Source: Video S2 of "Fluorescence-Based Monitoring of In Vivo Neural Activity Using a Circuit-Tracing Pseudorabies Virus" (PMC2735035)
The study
The authors put the calcium indicator G-CaMP2 into a pseudorabies virus tracing strain (PRV369), inject it into the salivary glands of mice, and image infected neurons of the submandibular ganglia (SMG) in the living, anaesthetised animal by two-photon microscopy.

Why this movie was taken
To film SMG neurons while an external stimulus is given, 48 h after inoculation. Greyscale; G-CaMP2 is brighter when calcium rises. Uninfected cells can show punctate autofluorescence. Two clips follow one another, with title labels: first electrical stimulation (50 frames; a tungsten electrode on axons, 10 pulses at 100 Hz; the caption does not say whether pre- or postsynaptic), then sensory stimulation (400 frames; 40°C distilled water into the mouth; image-stabilised). A white rectangle marks the stimulus. 256×256 pixels at 2 ms/line, so about 0.5 s per frame; playback about 10 and 20 times sped up. No scale bar is stated for the movie.

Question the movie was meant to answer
Does the fluorescence of labelled neurons change around each stimulus, and if so, in which cells and with what time course?

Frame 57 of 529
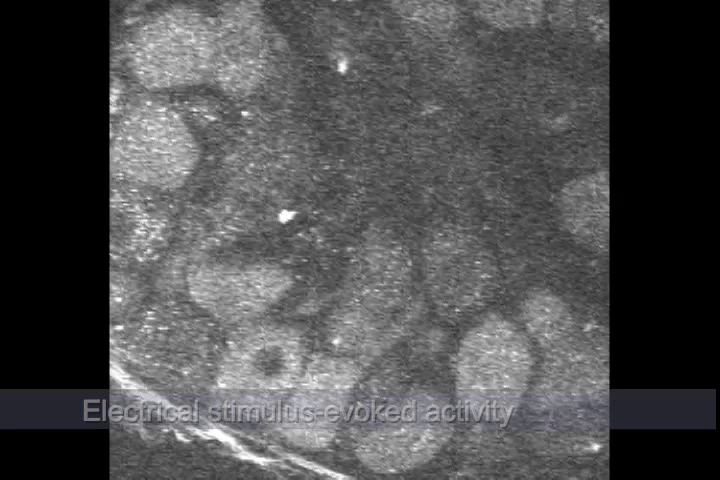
These are parasympathetic neurons of the submandibular ganglion, the last relay between brainstem and salivary gland. Preganglionic axons from the superior salivatory nucleus normally excite them through nicotinic acetylcholine receptors, and their own axons release acetylcholine onto gland cells to drive saliva secretion. The virus, injected into the gland, has travelled back along those axons and made infected neurons produce G-CaMP2. Spikes open voltage-gated calcium channels, so firing should brighten the cell body.

The experiment will apply 10 shocks at 100 Hz, a burst of about 0.1 s that fits within one scan. A responding neuron should therefore brighten almost at once and dim more slowly, as calcium is cleared and the indicator releases it. A response could be synaptic or antidromic, since the stimulated side is not given.

No stimulus mark is showing, so the ganglion appears to be at baseline. Many rounded somata glow moderately and fairly evenly, with no neuron standing out as strongly active, though one frame cannot exclude ongoing firing. One soma has a dark centre, probably a nucleus with little indicator. Dimmer, speckled cells may be uninfected, their puncta being autofluorescence. The bright fibrous band bordering the cells is probably the ganglion's connective-tissue sheath.

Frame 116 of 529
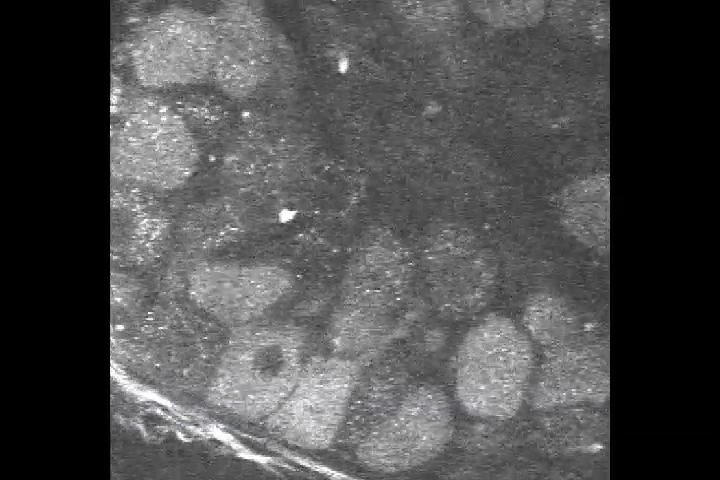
The ganglion still appears to be at rest: no infected soma brightens clearly and selectively, and no stimulus mark has appeared. Most of this stretch repeats one image while the title is shown and adds no biological time. Only the last dozen or so views are live, covering roughly four seconds, so this is a short baseline.

Over those seconds the G-CaMP2-filled somata hold their brightness to within a few percent, which fits low resting calcium without a recent burst of spikes. Basal glow also depends on how much indicator each neuron has made, so a brighter cell is not necessarily a more active one. Slight changes in cell outlines and in the fine texture between somata probably come from breathing or pulse moving the tissue through the optical plane. The dark centre persists in its soma, supporting a nucleus with little indicator, and the brightest specks stay put, as autofluorescent deposits would.

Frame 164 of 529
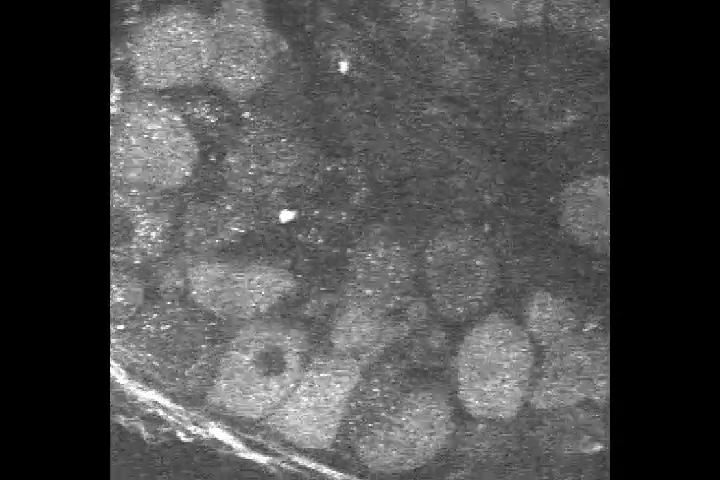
The shock has fired a small group of ganglion neurons. The white stimulus mark shows for a single view after roughly nine seconds of steady baseline, and by the next recorded scan, within about a second, G-CaMP2 has brightened in several somata at once. The angular soma beside the cell with the dark nucleus rises most obviously, by about 20%, and a thin process leaving it seems to brighten too. A large soma cut off by the far edge of the field rises by a similar amount and its small neighbour by about 10%. The dark-nucleus cell brightens weakly, by 5–10% for about a second, in its cytoplasm but not its indicator-poor nucleus.

The other infected somata and the autofluorescent specks stay level, which argues against a focus shift or a laser change. Calcium probably entered through voltage-gated channels during a short burst, then pumps and exchangers removed it: the small soma recovers in two to three seconds, the edge soma in about four and the angular one in six to seven. These neurons therefore still respond and clear calcium 48 h after inoculation.

The tight timing makes the shock the likely cause, although this is one trial. It cannot separate synaptic drive through preganglionic axons from antidromic spikes in the neurons' own axons. The selectivity probably reflects which axons the electrode recruited; in other work, submandibular ganglion cells lose most of their inputs during development (PMC3383738), so neighbours can have separate drives. Silent neighbours may not have been recruited, or rose too little for G-CaMP2.

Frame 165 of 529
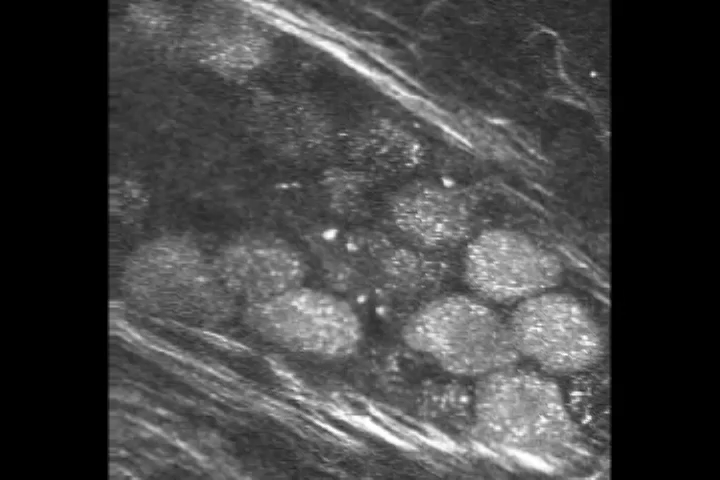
The movie has moved to another field of salivary ganglion neurons, most likely opening the sensory clip, so the change from the last frame is not a calcium response and brightness cannot be compared across the two. Here a tight cluster of rounded, G-CaMP2-filled somata lies between two bright fibrous bands, probably connective tissue enclosing the ganglion. Dimmer cells with scattered puncta among them may be uninfected and autofluorescent, or lie partly out of focus.

No stimulus mark is showing, and one frame cannot tell resting glow from firing: the brighter neurons may simply hold more indicator.

The coming test differs from direct shocks. Warm water should excite oral sensory fibres, whose signals reach the superior salivatory nucleus through the brainstem and return along preganglionic axons. A response would therefore require an intact reflex under anaesthesia and working synapses onto infected neurons, and could be delayed, prolonged or different from cell to cell.

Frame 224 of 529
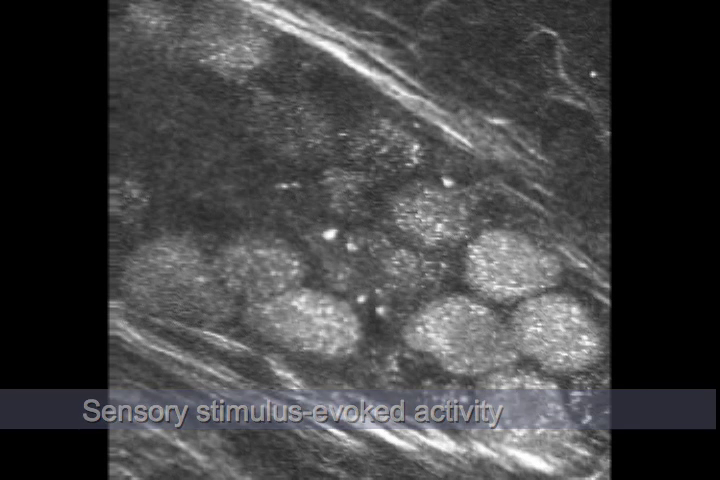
The ganglion neurons show no change here, and little or no biological time has passed: the grain within each soma is the same throughout, so one recorded image is being held while the title shows. The unchanging brightness is therefore not evidence that these cells were silent or that their calcium was steady.

The title confirms the earlier guess that this field belongs to the sensory test. No stimulus mark has appeared, so the present glow of each G-CaMP2-filled soma is its pre-stimulus reference. Any reflex response to the warm water should be judged cell by cell against that level, because the brighter neurons in the cluster may simply contain more indicator than the paler ones near the opposite end of the ganglion, which may also lie partly out of focus.

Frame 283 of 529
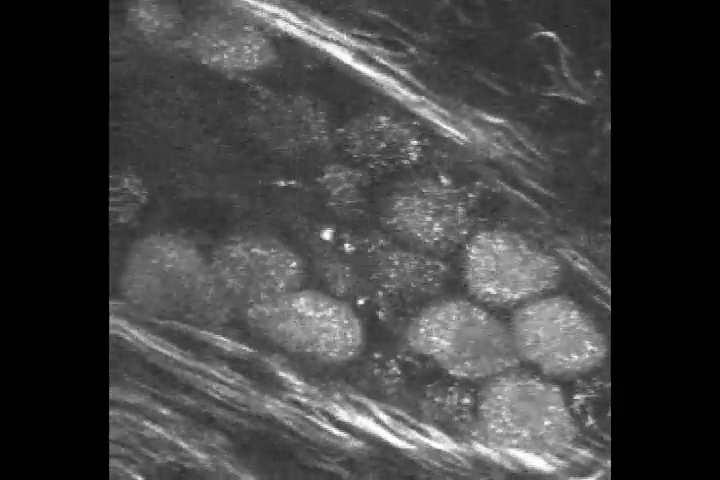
The ganglion neurons now appear to be at genuine rest before the sensory test: the recording is running, probably for about half a minute, and no infected soma shows a brightening that rises and decays. The tightly packed bright neurons and the paler ones keep much the same relative G-CaMP2 signal, and no stimulus mark has been seen. This suggests that, under anaesthesia, the brainstem is sending these cells little sustained burst-like drive. Sparse firing cannot be excluded, because G-CaMP2 reports single spikes poorly.

In the lowest neuron of the cluster, a smoother centre is ringed by bright grains. The centre is probably its nucleus, here holding some indicator, while the grains may be autofluorescent lysosomes or lipofuscin in the cytoplasm. A few specks between cells fade while the somata hold steady, so slight movement through the optical plane persists despite stabilisation; a real response must outlast such flicker.

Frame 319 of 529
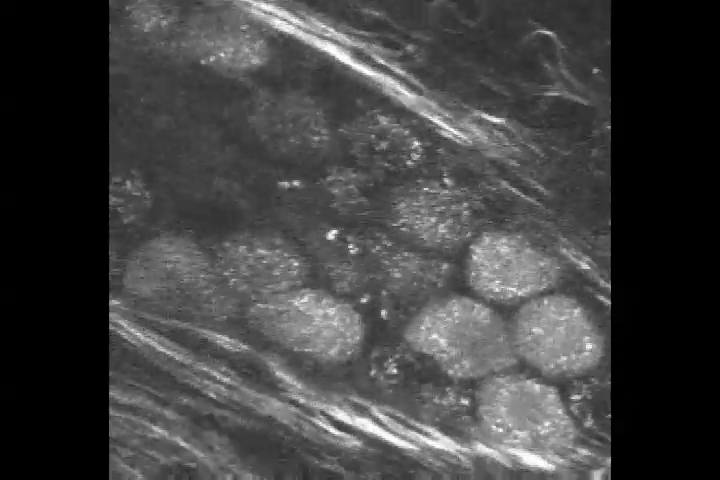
The ganglion neurons stay at rest for probably another 25 seconds or so, and the warm-water test has now begun: the white stimulus mark appears for a single view just before the end of this stretch. In the second or so since then no infected soma has yet brightened. That is unlike a direct shock and is what a reflex would predict, because the signal must excite oral sensory fibres, cross the brainstem and return along preganglionic axons, although delivery and warming could also take time.

Before the mark no infected soma shows a sustained rise in G-CaMP2 signal, and the bright, tightly packed neurons show no progressive dimming, so bleaching or indicator loss is not obvious here. In other work, virulent pseudorabies virus made cultured sympathetic neurons fire more and in electrical synchrony, while an attenuated tracing strain delayed these effects (PMC2763221). No such pattern appears in this baseline, consistent with a tracing strain that disturbs its host neurons less at this stage.

The neuron in the middle of the bright cluster has a smoother zone set to one side, probably an off-centre nucleus that contains indicator, like that of the lowest neuron. In other neurons, nuclear filling by GCaMP can accompany heavy expression and distorted or weaker responses (PMC5904127), so bright cells here need not be the best responders.

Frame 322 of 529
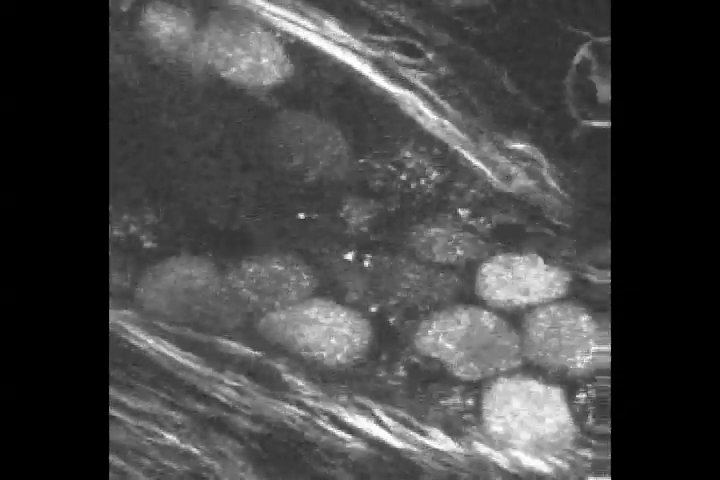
Several ganglion neurons have just fired nearly together, most likely in bursts, about one and a half to two seconds after the warm-water mark. The lowest neuron of the tight cluster brightens by nearly 60% and the uppermost by about a third, both between one view and the next. The larger neuron of the pair at the opposite end of the ganglion rises by about a quarter and the lowest of the group of three across the ganglion by nearly a fifth in the same step. All are still raised at the end, so calcium is probably still being cleared or firing continues. The two neurons between the cluster responders change far less, which argues against a focus shift as the main cause.

Such near-synchrony across separated cells suggests a volley in preganglionic axons, and its timing fits the salivary reflex to warm water, with unresponsive cells receiving other inputs. This is one trial, so coincidence is unlikely but not excluded. The tissue shifts and distorts mostly in the views after the rise, possibly from a swallow or gland movement. That makes the smaller changes, in the group of three and in the smaller cell of the far pair, less certain.

The lowest neuron's smoother central zone brightened too, so its indicator-filled nucleus did not prevent a strong response, weakening my earlier caution for this cell.

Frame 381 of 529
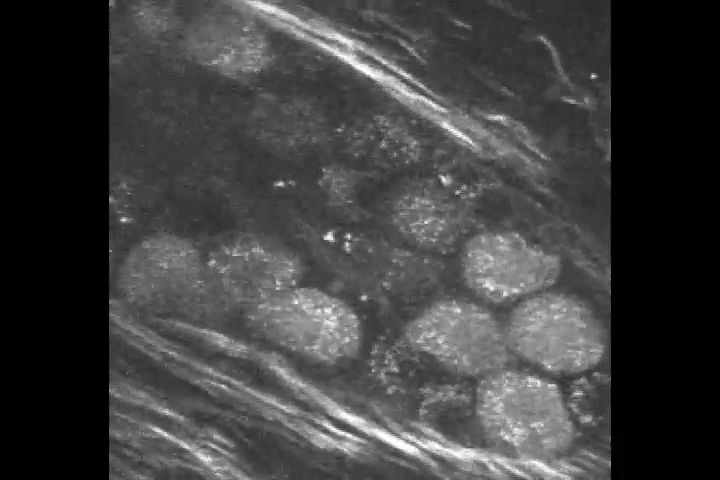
The responding neurons clear their calcium at different speeds, and one more neuron joins late before the ganglion returns to rest. The uppermost neuron of the tight cluster and the lowest of the group of three are near baseline within about five seconds. The lowest cluster neuron takes about nine seconds to lose half its rise and about fourteen to settle. It probably fired longer or took in more calcium, though slower extrusion or more indicator binding calcium could also delay recovery. Its smooth central zone stands out again as the glow falls.

The middle neuron of the group of three, unchanged during the first volley, starts to brighten about three seconds after it, rises by about 30%, stays high for roughly eight seconds and then falls. Its neighbours do not follow and the tissue has largely settled, so this is most likely a delayed calcium rise. A later or weaker branch of the reflex, or a slower input, could drive it.

The larger cell of the pair at the opposite end stays bright for about ten seconds, well after the tissue has moved back. That favours real calcium over movement into focus; its smaller companion, which fades as the tissue shifts, remains doubtful.

For about the last 25 seconds no infected soma clearly brightens again. The drive was therefore probably brief, as a transient reflex volley after the warm water would be, but with cell-to-cell differences in onset and duration.

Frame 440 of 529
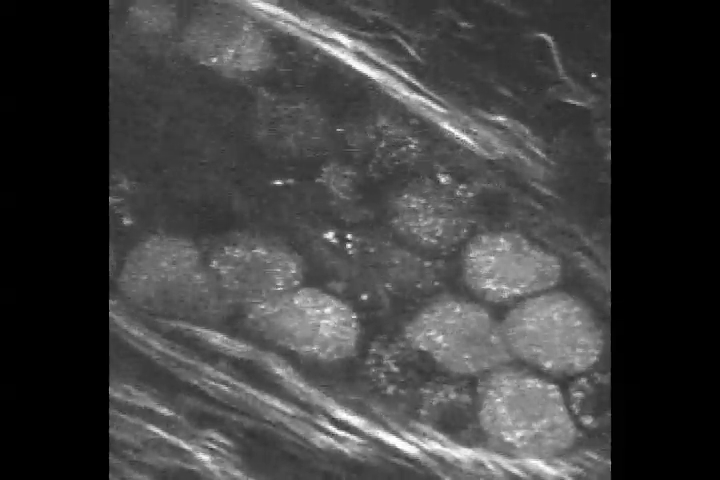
The ganglion neurons stay at rest for probably another half minute or slightly more, with no sign of a second volley like the one that followed the warm water. The lowest and uppermost neurons of the tight cluster hold near their resting G-CaMP2 glow, as do the late responder in the group of three and the larger cell of the far pair. The small differences are no larger than motion flicker. A repeat of the long transients would be noticed, but a few spikes could be missed.

The lowest neuron's smooth nuclear zone remains distinct and its glow neither creeps up nor sinks below baseline. This suggests that its calcium clearance was complete and that neither the burst nor the imaging left it overloaded with calcium.

One episode soon after the stimulus mark, followed by long quiet, fits a transient reflex drive better than virus-induced rhythmic bursting. Sensory adaptation, cooling of the water or the end of its delivery could explain the silence, since no further mark appears.

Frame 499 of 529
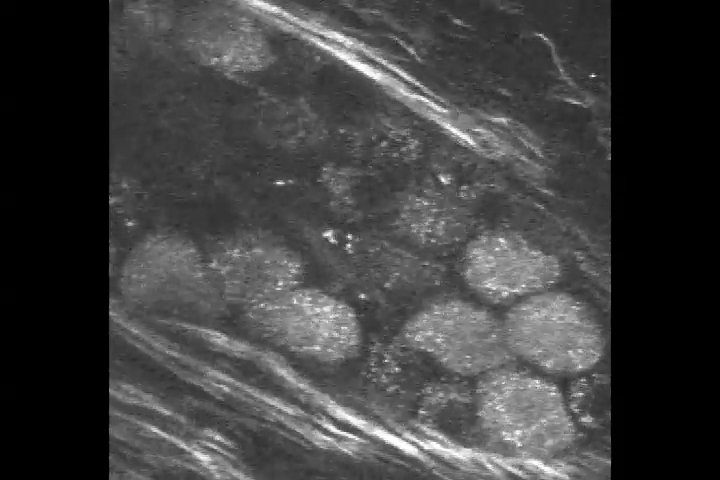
Two ganglion neurons fire again, one after the other, more than a minute and a half after the warm-water volley. The middle neuron of the group of three, the late responder before, brightens by about a quarter within two to three seconds, holds for roughly ten seconds and then falls back. About seven seconds after its onset, while it is still bright, the larger neuron of the pair at the opposite end rises abruptly by a similar amount and fades over about ten seconds.

Each G-CaMP2 rise fills one soma and spares its neighbours, and the tissue barely moves, so calcium entry during a burst is far likelier than a shift through the optical plane. The lowest and uppermost neurons of the tight cluster, both strong responders to the first volley, stay at rest throughout, as do the two between them.

No new stimulus mark appears, so these events are probably spontaneous, or driven by late, irregular preganglionic activity such as a swallow or lingering oral stimulation. Their staggered onsets differ from the near-synchronous volley and argue against one shared input reaching all these cells. They also show that a neuron that responded around the stimulus can fire without one, so part of its earlier rise could in principle be spontaneous too. Afterwards both cells return to baseline and the ganglion is quiet again.

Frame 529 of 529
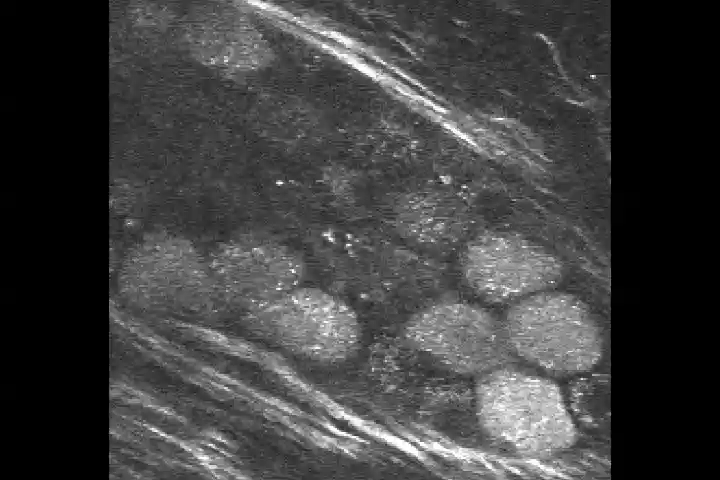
The lowest neuron of the tight cluster has fired again, this time alone. Its G-CaMP2 signal rose by about 40% through the whole soma, nuclear zone included, within two to three seconds. It is still well raised a few seconds later, when the movie ends, though starting to fade, so its recovery goes unseen. The climb is more gradual than its single-step rise after the warm water, which suggests a burst that built up rather than one abrupt volley. The same cell dimmed slowly before, so a large calcium load is likely again.

Its neighbours and the speckled cells stayed steady, and its outline did not shift, so motion is an unlikely cause. The uppermost neuron, its partner in the earlier volley, did not brighten. These two therefore need not share all their drive: this neuron may have its own preganglionic input, or may be more excitable, perhaps through infection.

This event comes a little over two minutes after the volley with no new stimulus mark, and follows the two separate firings in other cells. It is probably spontaneous, or driven by ongoing brainstem activity, rather than a direct response to the water. Scattered events in single cells do not resemble rhythmic, synchronous viral bursting.

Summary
Submandibular ganglion neurons relay brainstem commands to the salivary gland. Preganglionic axons excite them, and spikes open calcium channels, so G-CaMP2 made from the retrogradely carried virus brightens. In the electrical clip, about nine seconds of quiet precede the stimulus mark at frame 134. By the next scan the angular soma and a large soma at the far edge brightened by about 20%, the edge cell's small neighbour by about 10% and the dark-nucleus cell weakly. They recovered within about one to seven seconds while other somata stayed level.

The sensory clip shows a new field, held still until about frame 229 and then quiet for about a minute. The warm-water mark appears at frame 317. By frame 320 the lowest and uppermost neurons of the tight cluster, the larger cell of the far pair and the lowest of a group of three had brightened; the middle of that group followed about three seconds later. All had recovered by about frame 345. After more than a minute of quiet, the middle neuron of the group (from frame 463), the far-pair cell (from 474) and the lowest cluster neuron (from about 519) each fired separately, with no new mark.

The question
Yes, in some cells, with one trial of each stimulus. After the shock, at least three somata, with a weak fourth, brighten within about a second. After warm water, four brighten about one and a half to two seconds after the mark and one later, by about 20–60%; the cluster's two middle neurons change far less. Decays last from about five seconds to fourteen in the lowest neuron. Tissue moves just after the sensory rise, so the smaller changes are less certain. Three of the water responders also fire later without a mark, so stimulus timing is suggestive rather than proven for each cell. In the paper's Video S1, an unstimulated field at 48 h is nearly silent, with at most a brief change in one small, dim soma, which supports evoked responses. It is a different field, and repeated trials are missing.

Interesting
First, the shock acts within about a second but warm water takes one and a half to two. The delay may be the reflex path through the brainstem, or only water delivery and warming. The difference is fairly clear, its cause is not. Cutting the chorda tympani, or blocking nicotinic receptors with hexamethonium, should abolish a reflex response.

Second, recovery differs between cells: the lowest neuron takes about fourteen seconds and its partner about five. It may have fired longer, or infection or heavy indicator expression may slow its calcium decay. Its smooth central zone, probably the nucleus, brightens too. Recording spikes while imaging, and comparing cells by expression level, would separate these.

Third, cells that fired nearly together after the water later fired one by one. They may have partly separate preganglionic inputs, or some may be spontaneously active through infection. This rests on three late events, so confidence is low. Longer recordings with and without stimuli, and nerve section, would test it.

